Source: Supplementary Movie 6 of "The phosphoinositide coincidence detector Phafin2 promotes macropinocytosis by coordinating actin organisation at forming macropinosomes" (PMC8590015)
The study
The authors use live imaging of cultured human cells to study Phafin2, a protein with two lipid-binding domains (PH and FYVE), in macropinocytosis, the uptake of extracellular fluid into large vesicles (macropinosomes) that form from membrane ruffles.

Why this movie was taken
It tests the role of the lipid PtdIns3P by acutely releasing MTM1, a phosphatase that removes it. RPE1 cells stably expressing Phafin2-GFP (green) also carry mCherry-FKBP-MTM1 (wild type, active; red) and a mitochondrial SNAP-tag anchor. Overnight rCD1 tethers MTM1 to mitochondria; 1 µM FK506 is added during imaging to release it into the cytoplasm, which the red channel monitors. The colours are inferred from the tags. RPE1 cells were generally stimulated with HGF just before imaging. Single merged panel, deconvolved, one image every 5 s. No clock or scale bar is seen in the frames supplied, and the time of FK506 addition is not stated.

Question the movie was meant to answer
Does releasing active MTM1 from mitochondria change where Phafin2 is found, particularly at forming macropinosomes, and if so, how and when?

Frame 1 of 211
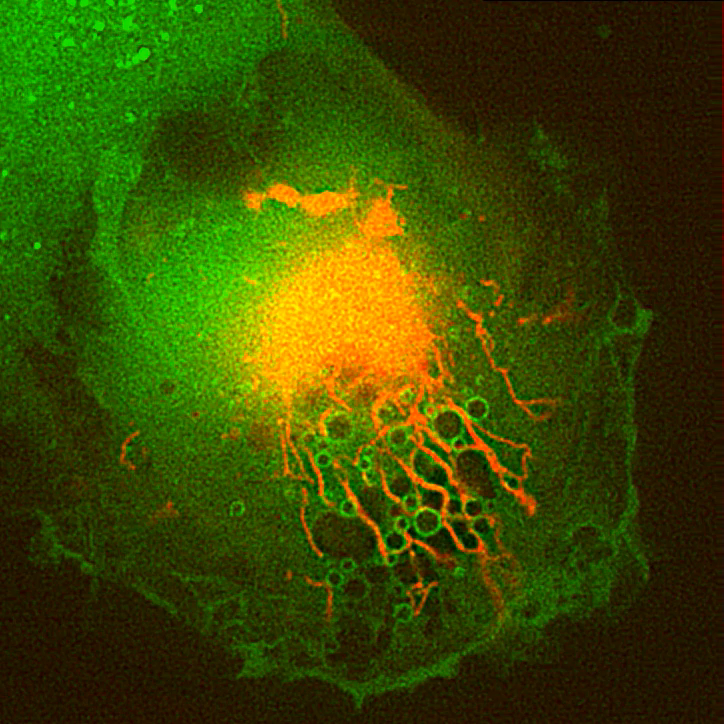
This human epithelial cell takes up fluid by macropinocytosis. Actin-driven ruffles fold over and seal, and the resulting vesicles move inward and mature as Vps34 makes PtdIns3P on their membranes. Phafin2 can bind such membranes through its FYVE domain, which recognises PtdIns3P, and its PH domain, which adds further phosphoinositide contacts. The experiment asks which Phafin2 pools need PtdIns3P: FK506 should displace FKBP-MTM1 from its rCD1 tether, freeing the phosphatase to strip that lipid within the cell.

For now MTM1 is held on mitochondria, since its mCherry signal follows thin tubules reaching toward the ruffling edge and a dense perinuclear mass, probably crowded mitochondria partly out of focus. Release is not yet evident. Phafin2 coats many round vesicles among those tubules, most likely macropinosomes and other endosomes, which suggests that their PtdIns3P is still intact despite nearby tethered enzyme. Several larger dark vacuoles have little or no coat, so not every compartment recruits it equally. Phafin2 also marks the folded cell margin, where ruffles form, and fills the cytosol, though thicker cytoplasm or membrane folds alone could brighten these regions. A neighbouring cell expresses much Phafin2 with no obvious MTM1, and may serve as an internal comparison.

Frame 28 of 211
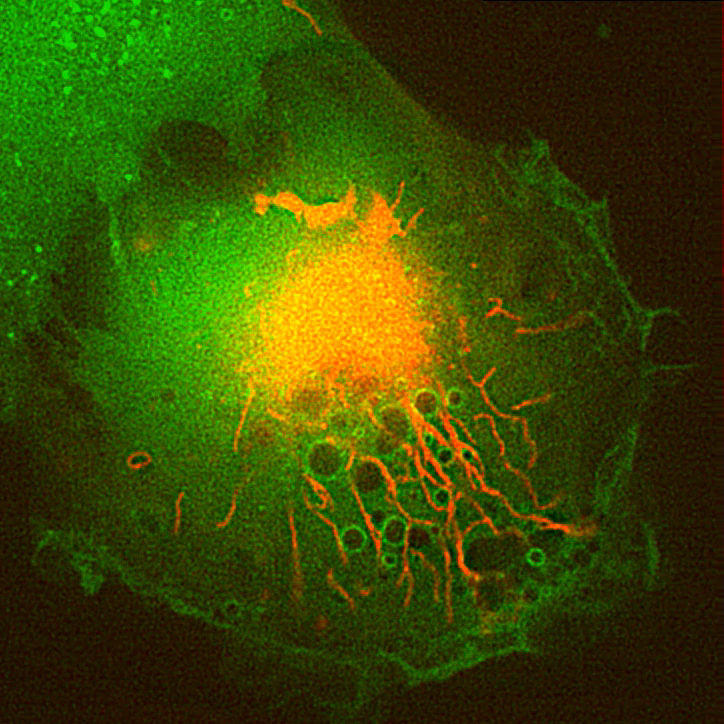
The cell keeps ruffling and enlarges its macropinosomes by fusion over these two-odd minutes, with PtdIns3P apparently still available to Phafin2. About a minute in, two well-ringed vacuoles among the mitochondria very likely fuse: one swells as its neighbour shrinks, leaving a single larger ringed vacuole within about 15 seconds. Beside them, a large, nearly bare vacuole takes in a neighbour and gains a Phafin2 coat over the next half minute, so new Vps34 product or membrane from coated endosomes is probably reaching it.

Just behind the ruffling margin, a small vesicle shows a faint Phafin2 ring within the first 10 to 30 seconds, brightens by about a minute and keeps it, as a young macropinosome building up PtdIns3P might; its closure was not captured. Next to it, several dark compartments run together into a much larger vacuole that stays almost bare, so coating varies between neighbours in the same cytoplasm.

These fusions and inward movement help explain why the crowd of small ringed vesicles thins while larger vacuoles gather near the perinuclear mass. MTM1 remains on mitochondria, with no clear cytosolic rise. Its one ring is a hooked mitochondrion, not a vesicle coat. This still reads as the pre-release state.

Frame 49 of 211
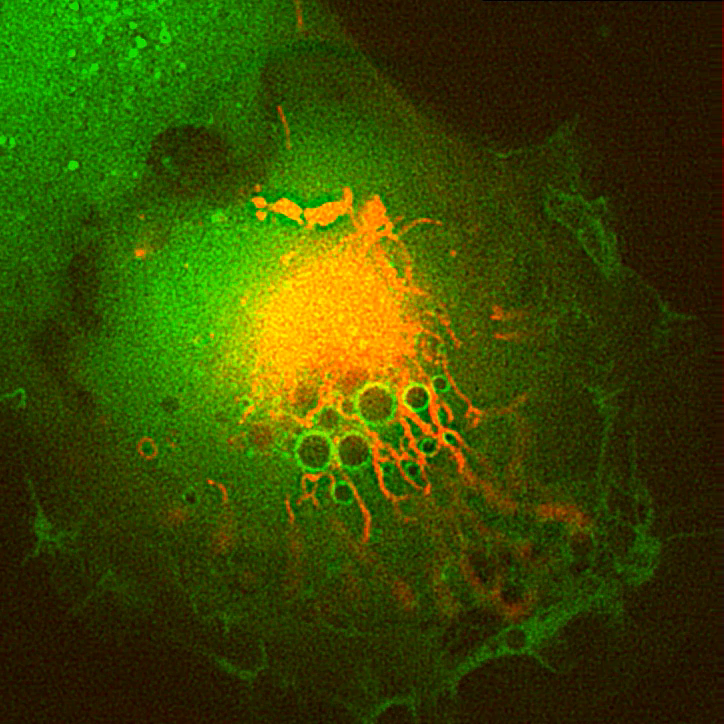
The cell is still maturing macropinosomes by coating and fusing them. About a minute into the interval a small vesicle merges with a ringed vacuole, whose outline bulges and rounds up within 10 seconds or so; half a minute later that ringed vacuole merges with a deeper, nearly bare one, which then carries a clearer coat. Fusion therefore probably delivers Phafin2-binding membrane to bare vacuoles. Other deep vacuoles brighten gradually over about a minute without a visible fusion, as continued Vps34 activity would explain, though a section nearer a vacuole's equator would also sharpen its ring.

At the margin, a dark pocket inside a ruffle is bordered by a thick, Phafin2-rich wall for about 30 seconds and then moves inward nearly bare. In other recordings Phafin2 visits macropinosomes twice, briefly just after scission and again on endosome-like stages [PMC8325962]; this could be the first visit, but ruffle cytoplasm around the pocket could look alike. A second small pocket appears in the ruffle near the end. The large bare vacuole behind the ruffle shrinks or leaves view early without gaining a coat, while the small ringed vesicle beside it keeps its ring for well over a minute.

MTM1 stays on mitochondria. Only in the last image do peripheral mitochondria and rings blur while deeper ones stay sharp, so this is a focus shift, possibly from handling the dish, rather than release or coat loss.

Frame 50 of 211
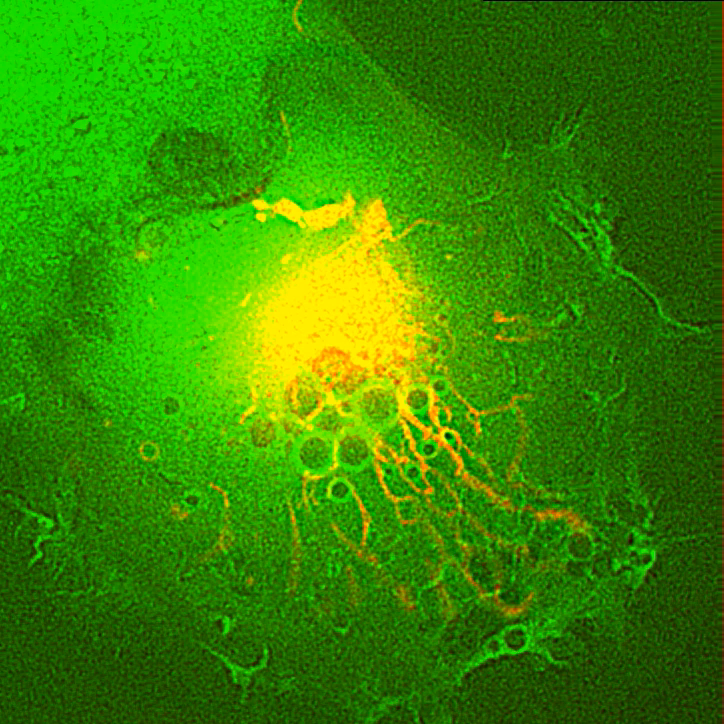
The cell shows no sign yet that MTM1 has been freed: its signal still follows discrete mitochondria, and the peripheral tubules that had blurred are again traceable, supporting the earlier reading of a focus shift. The sudden rise in Phafin2-channel signal also covers the cell-free area, so it reflects stray light or a changed intensity scale, possibly during drug addition, not more Phafin2 or a shift into the cytosol.

Phafin2 still rings the deep vacuoles, though more diffusely on the largest. With focus and background both changed, that is not evidence of PtdIns3P loss. A smaller vacuole just peripheral to them keeps a clear coat. At the margin, the dark pocket inside the ruffle now has a distinct Phafin2 outline with a smaller ring beside it, probably nascent macropinosomes, although refocusing could have revealed existing outlines and closure cannot be confirmed. Other ruffles have visibly refolded, so membrane remodelling continues.

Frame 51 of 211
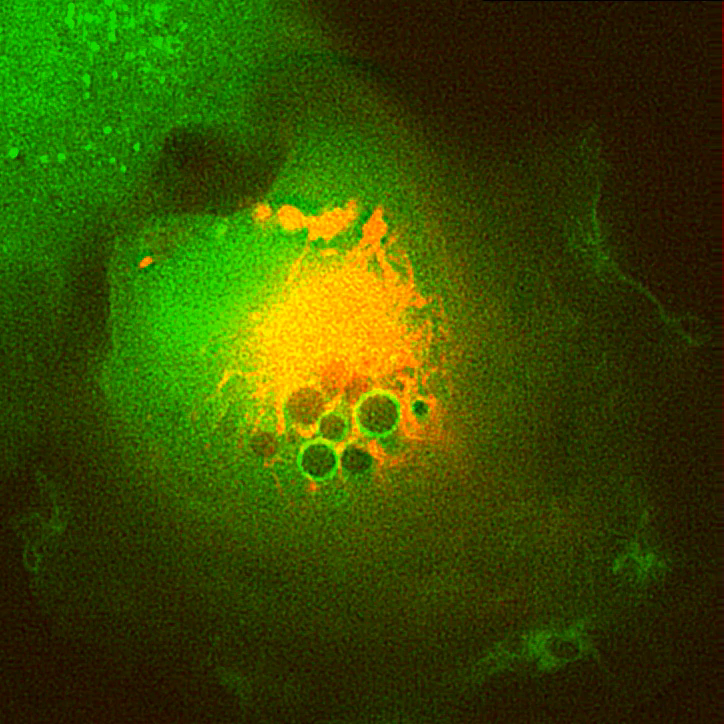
The cell still holds MTM1 on mitochondria and PtdIns3P on its deep vacuoles, as far as this step can show. The optical plane has apparently moved into thicker cytoplasm: perinuclear mitochondria and vacuoles sharpen, while thin peripheral tubules and ruffles fade together. The faint mCherry haze beyond the mitochondria could be their out-of-focus signal, and since it also reaches cell-free areas, it is not evidence of release.

Phafin2 now forms crisp, continuous rings on two large vacuoles, including the largest, whose coat looked diffuse a moment ago. That supports defocus rather than PtdIns3P loss. A neighbouring vacuole looks less coated, and the small ringed one just peripheral to the group is gone from view; with focus changed, neither shows that Phafin2 has dissociated.

At the margin, the ruffle still outlines a pocket, now wider and blurred. It may be enlarging or refolding, but its closure remains unresolved. The neighbouring cell's newly visible Phafin2 puncta, probably endosomes, likewise fit a new plane.

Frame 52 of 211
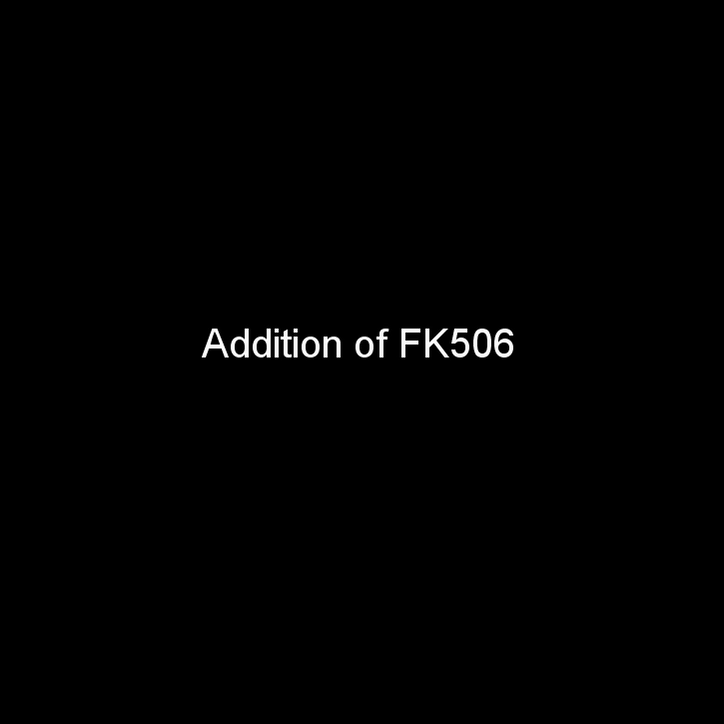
The cell now receives FK506, as the title card states, but no cell is imaged, so the card itself carries no evidence of a response and its screen time is not experimental time. FK506 should occupy the FKBP pocket that rCD1 uses to hold MTM1 on mitochondria, letting the phosphatase diffuse off and reach PtdIns3P on endosomes and macropinosomes.

The last views before the card are therefore the reference state: MTM1 still sits on mitochondria, and Phafin2 still forms continuous rings on deep vacuoles. The focus and background changes just beforehand fit handling of the dish for drug addition, which strengthens the earlier reading that they were not phosphatase release.

If release works, mCherry should spread through the cytosol first, and Phafin2 rings that depend on PtdIns3P should then fade. Two pools are at stake. Phafin2 reaches macropinosomes just after scission and again at the endosome-like stage [PMC8325962]; its FYVE domain is needed for both, its PH domain only for the early one, where PtdIns3P and PtdIns4P act together [PMC9324892]. So the early coat could be sensitive to MTM1 too. Freed MTM1 will also serve as a volume marker: ruffle signal shared by both proteins would be thick cytoplasm rather than Phafin2 binding.

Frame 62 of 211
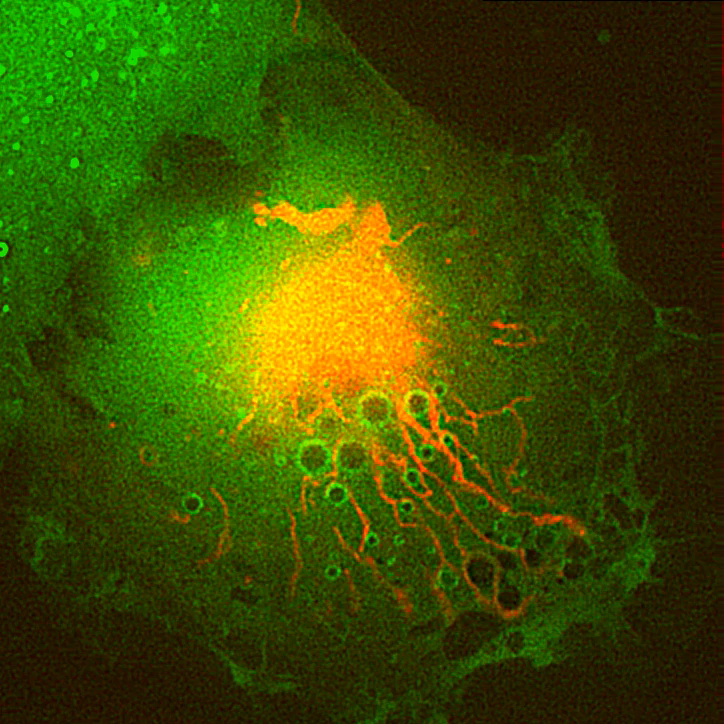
The cell has not visibly released MTM1 in this first view after the FK506 card, and its vesicles still appear to hold PtdIns3P. The mitochondria trace almost the same network as just before the card, so although the card fills ten movie frames, probably only some 10 to 25 seconds passed in the cell. That is little time for FK506 to enter, and tethered FKBP must let go of rCD1 before the drug can occupy its pocket. The weak mCherry haze extends beyond the cell, so it does not demonstrate a cytosolic pool, although a small released fraction could be hidden within it.

Phafin2 still coats several deep vacuoles, as strongly as before the card, and many smaller vesicles among the peripheral mitochondria. These peripheral rings are back in view with the tubules, supporting the focus explanation for their earlier disappearance. Larger vacuoles behind the ruffles remain nearly bare, but such vacuoles existed before FK506, so they do not indicate PtdIns3P removal. The small pocket inside the ruffle is still in place, surrounded by Phafin2-bright margin.

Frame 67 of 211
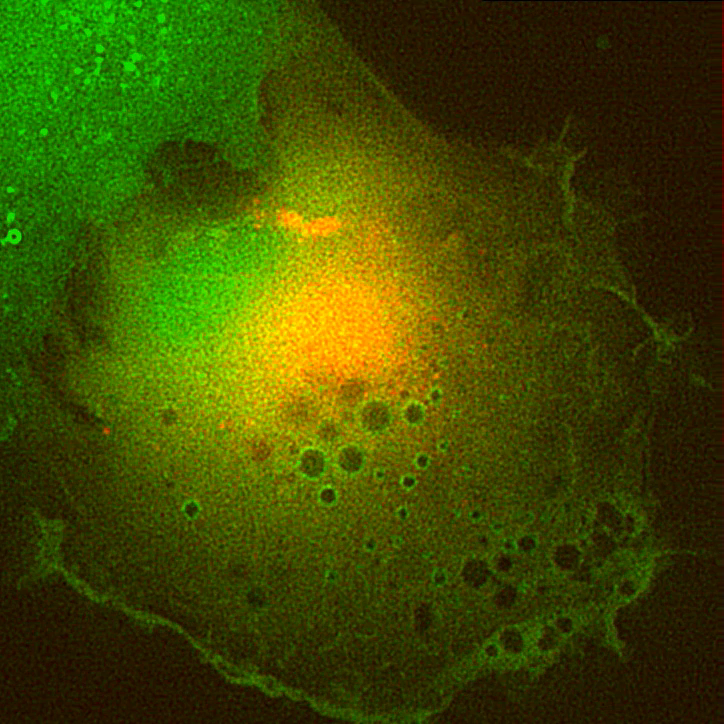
The cell now releases MTM1 from its mitochondria, within seconds of the first view after the FK506 card. A brief focus shift hides the peripheral tubules, but when the small vesicles around them return, within about 10 seconds, only traces of mitochondria do, and these are gone a few seconds later; defocus alone cannot explain that. mCherry meanwhile climbs through this cell's cytoplasm, reaching about half its final peripheral level by the end, but not in the MTM1-free neighbour or the cell-free area. Much signal remains in the perinuclear mass, from thick cytoplasm or unreleased enzyme. The adjacent region that stays poor in MTM1 is probably the nucleus, excluding the fusion protein.

Phafin2 coats respond almost at once. The small rings among the former tubules dim or disappear, so that less than half of the brightly ringed area remains, and the deep vacuoles lose contrast while staying the same size. Cytosolic Phafin2 around them does not rise enough to mask them, so MTM1 is probably removing PtdIns3P within tens of seconds of reaching these membranes. Phafin2 still brightens the ruffling margin, where dark vacuoles cluster, so release has not stopped ruffling; whether these are newly closed macropinosomes is unclear.

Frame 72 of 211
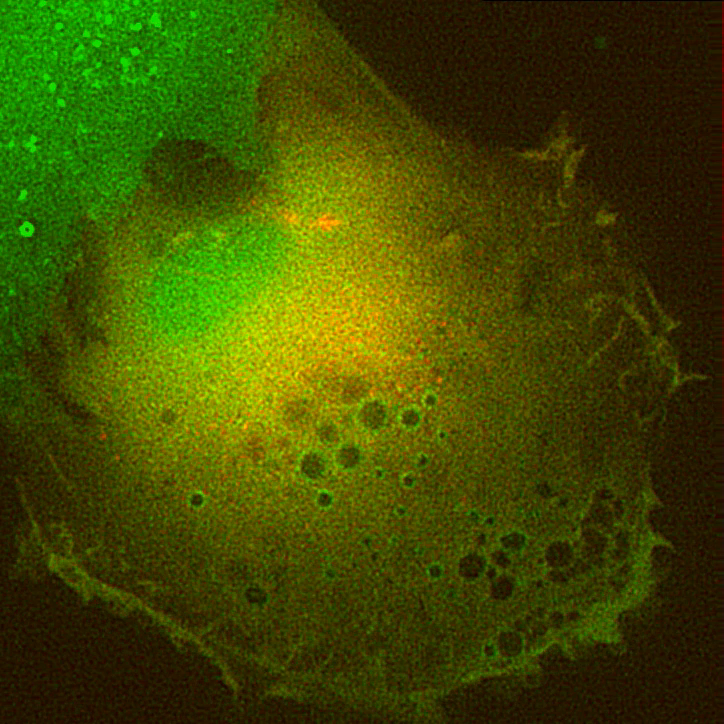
The cell keeps freeing the MTM1 that was held around the nucleus. Over about 25 seconds the dense perinuclear mCherry signal falls by roughly two thirds of its eventual drop and spreads into a haze that is still brightest there, leaving two shrinking clumps beside the nucleus, probably the last tethered mitochondria. The earlier residue was therefore largely unreleased enzyme, not just thick cytoplasm. In the periphery mCherry is already near its final level and reaches the ruffles, as expected of a diffusing protein, while the nucleus stays poor in MTM1 but rich in Phafin2-GFP, probably because the larger fusion cannot pass nuclear pores readily.

Phafin2 coats on the deep vacuoles thin further and many small peripheral rings can no longer be traced; under a third of the brightly ringed area present just before release remains. The vacuoles themselves persist, and a ringed vesicle in the MTM1-free neighbour stays bright, which favours PtdIns3P removal over bleaching. Loss is incomplete: some vesicles keep faint rings, so remaining lipid or continuing Vps34 synthesis may still hold Phafin2.

The margin keeps refolding. The pocket that sat in the ruffle before release has grown and separated from the edge as a round vacuole, so it has probably sealed, though fission was not seen.

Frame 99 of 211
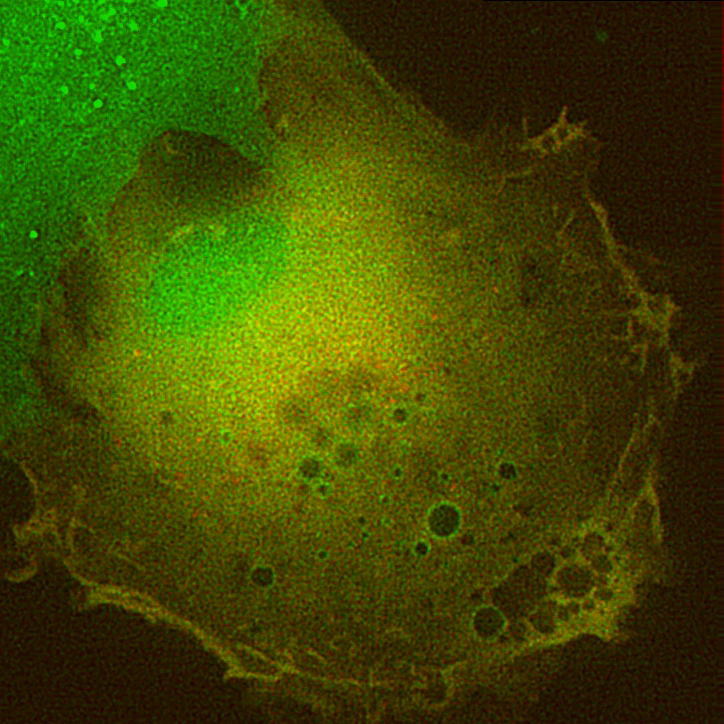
The cell now has essentially all its visible MTM1 in the cytoplasm, yet Phafin2 strengthens on some macropinosomes that formed before release. The last perinuclear mCherry clumps fade within about a minute, while coats on the deep vacuoles keep weakening slowly.

Closer to the margin, one of two vacuoles present since before release gains a clear Phafin2 ring in the first 10 seconds or so. It touches its less coated neighbour, and about 70 seconds into the interval the two fuse: a dumbbell outline rounds into a single larger vacuole within about 10 seconds. That vacuole keeps a bright, continuous ring for the remaining 50 seconds or so. The vacuole that came out of the ruffle also carries its own Phafin2 ring, richer in Phafin2 than in MTM1, with one brief dip. Vps34 may locally outpace MTM1 on these compartments. A PH-domain contact with another lipid is less likely to suffice, because Phafin2 needs its FYVE domain at both stages [PMC9324892].

The ruffle meanwhile fills with closely packed, possibly new vacuoles. Their walls carry no more Phafin2 relative to MTM1 than the open cytoplasm does, so cytoplasm squeezed between them accounts for the outlines and specific recruitment is not seen there.

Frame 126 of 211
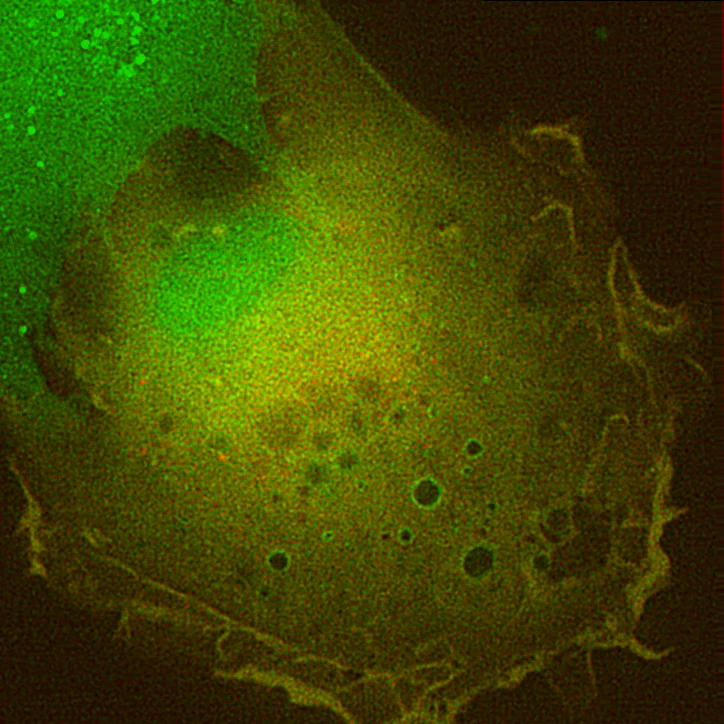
The cell moves its surviving macropinosomes inward while some still hold Phafin2, although MTM1 has been cytoplasmic for minutes. The large fused vacuole keeps a steady bright ring throughout as it travels toward the nucleus and gets somewhat smaller, which could reflect fluid loss and membrane retrieval or a different optical section. Several smaller vacuoles also stay ringed, whereas the deep perinuclear ones are now almost bare. MTM1 therefore has not erased every coat; ongoing Vps34 activity could sustain the rest.

The large vacuole that left the ruffle loses its ring within about 45 seconds and stays nearly bare to the end, with at most a slight return. Its dark lumen keeps its size and sharpness meanwhile, so this is coat loss rather than focus. An early coat followed by a bare period fits the two-visit pattern known for Phafin2 [PMC8325962], but MTM1 catching up with its PtdIns3P would look the same.

The packed ruffle vacuoles collapse or leave view over roughly 45 to 70 seconds, so many were probably open folds or short-lived compartments. By the end, two vacuoles at the inner edge of that region have faint Phafin2 rims, possibly young macropinosomes recruiting it despite free MTM1, but their closure was not seen. Ruffling continues along the margin.

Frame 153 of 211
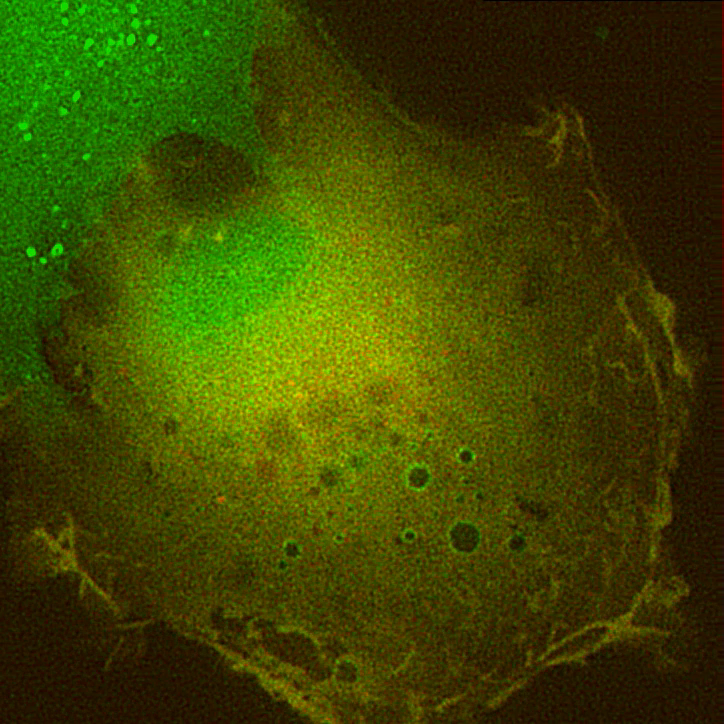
The cell keeps Phafin2 on a few macropinosomes for over two more minutes despite cytoplasmic MTM1, while its deep perinuclear vacuoles stay bare. The fused vacuole shrinks further with its ring intact, and a smaller vacuole beside it also stays ringed. The large vacuole that left the ruffle regains a clear, continuous ring in the first half minute or so, which keeps strengthening while its size hardly changes. Its earlier loss was therefore reversible, as expected if it passed from the early to the endosome-like coating stage, or if Vps34 slowly gained on MTM1. Endosomes in the MTM1-free neighbour remain much brighter.

Of the two faintly rimmed candidates near the old ruffle, the larger flattens into a dark slit, suggesting an open or unstable compartment; the smaller persists and moves inward with a weak rim.

Another stretch of margin now ruffles, and dark pockets open behind it within the last minute or so, the largest long and oval. Their bright walls are no richer in Phafin2 relative to MTM1 than ordinary cytoplasm, so they are folds or squeezed cytoplasm and show no specific Phafin2 recruitment. One small pocket is round by the end, but closure is unproven.

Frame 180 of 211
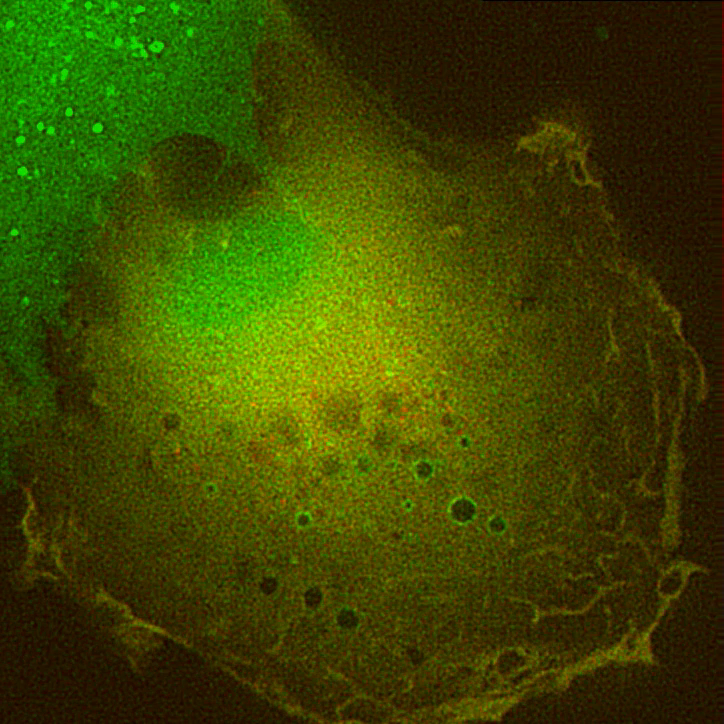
The cell still makes macropinosomes with MTM1 free in its cytoplasm, but these new ones lack a Phafin2 coat. Along the recently ruffling margin, the large oval pocket collapses within about 25 seconds, leaving a round remnant at one end, and two neighbouring pockets round up; by about a minute into the interval three separate vacuoles remain. They stay inside the cell and move inward as the ruffle flattens, so they have very probably sealed, though fission itself was not seen. Neither while they separate nor for most of the next minute and a half does a clear Phafin2 ring appear on them; only the one nearest the margin has a faint rim by the end. Loss of PtdIns3P may be blocking the coat that Phafin2 normally forms just after scission [PMC8325962], although bare vacuoles also existed before release.

Farther inward, the weakly rimmed survivor from the older ruffle gains a clearer Phafin2 ring in the last 45 seconds or so. Slow recruitment is therefore still possible, most likely through residual PtdIns3P. The large ringed vacuole keeps its coat. The fused vacuole is smaller and its ring slightly weaker, fitting fluid and membrane loss or a shifted optical section. Elsewhere, ruffles enclose fresh pockets whose closure is unresolved.

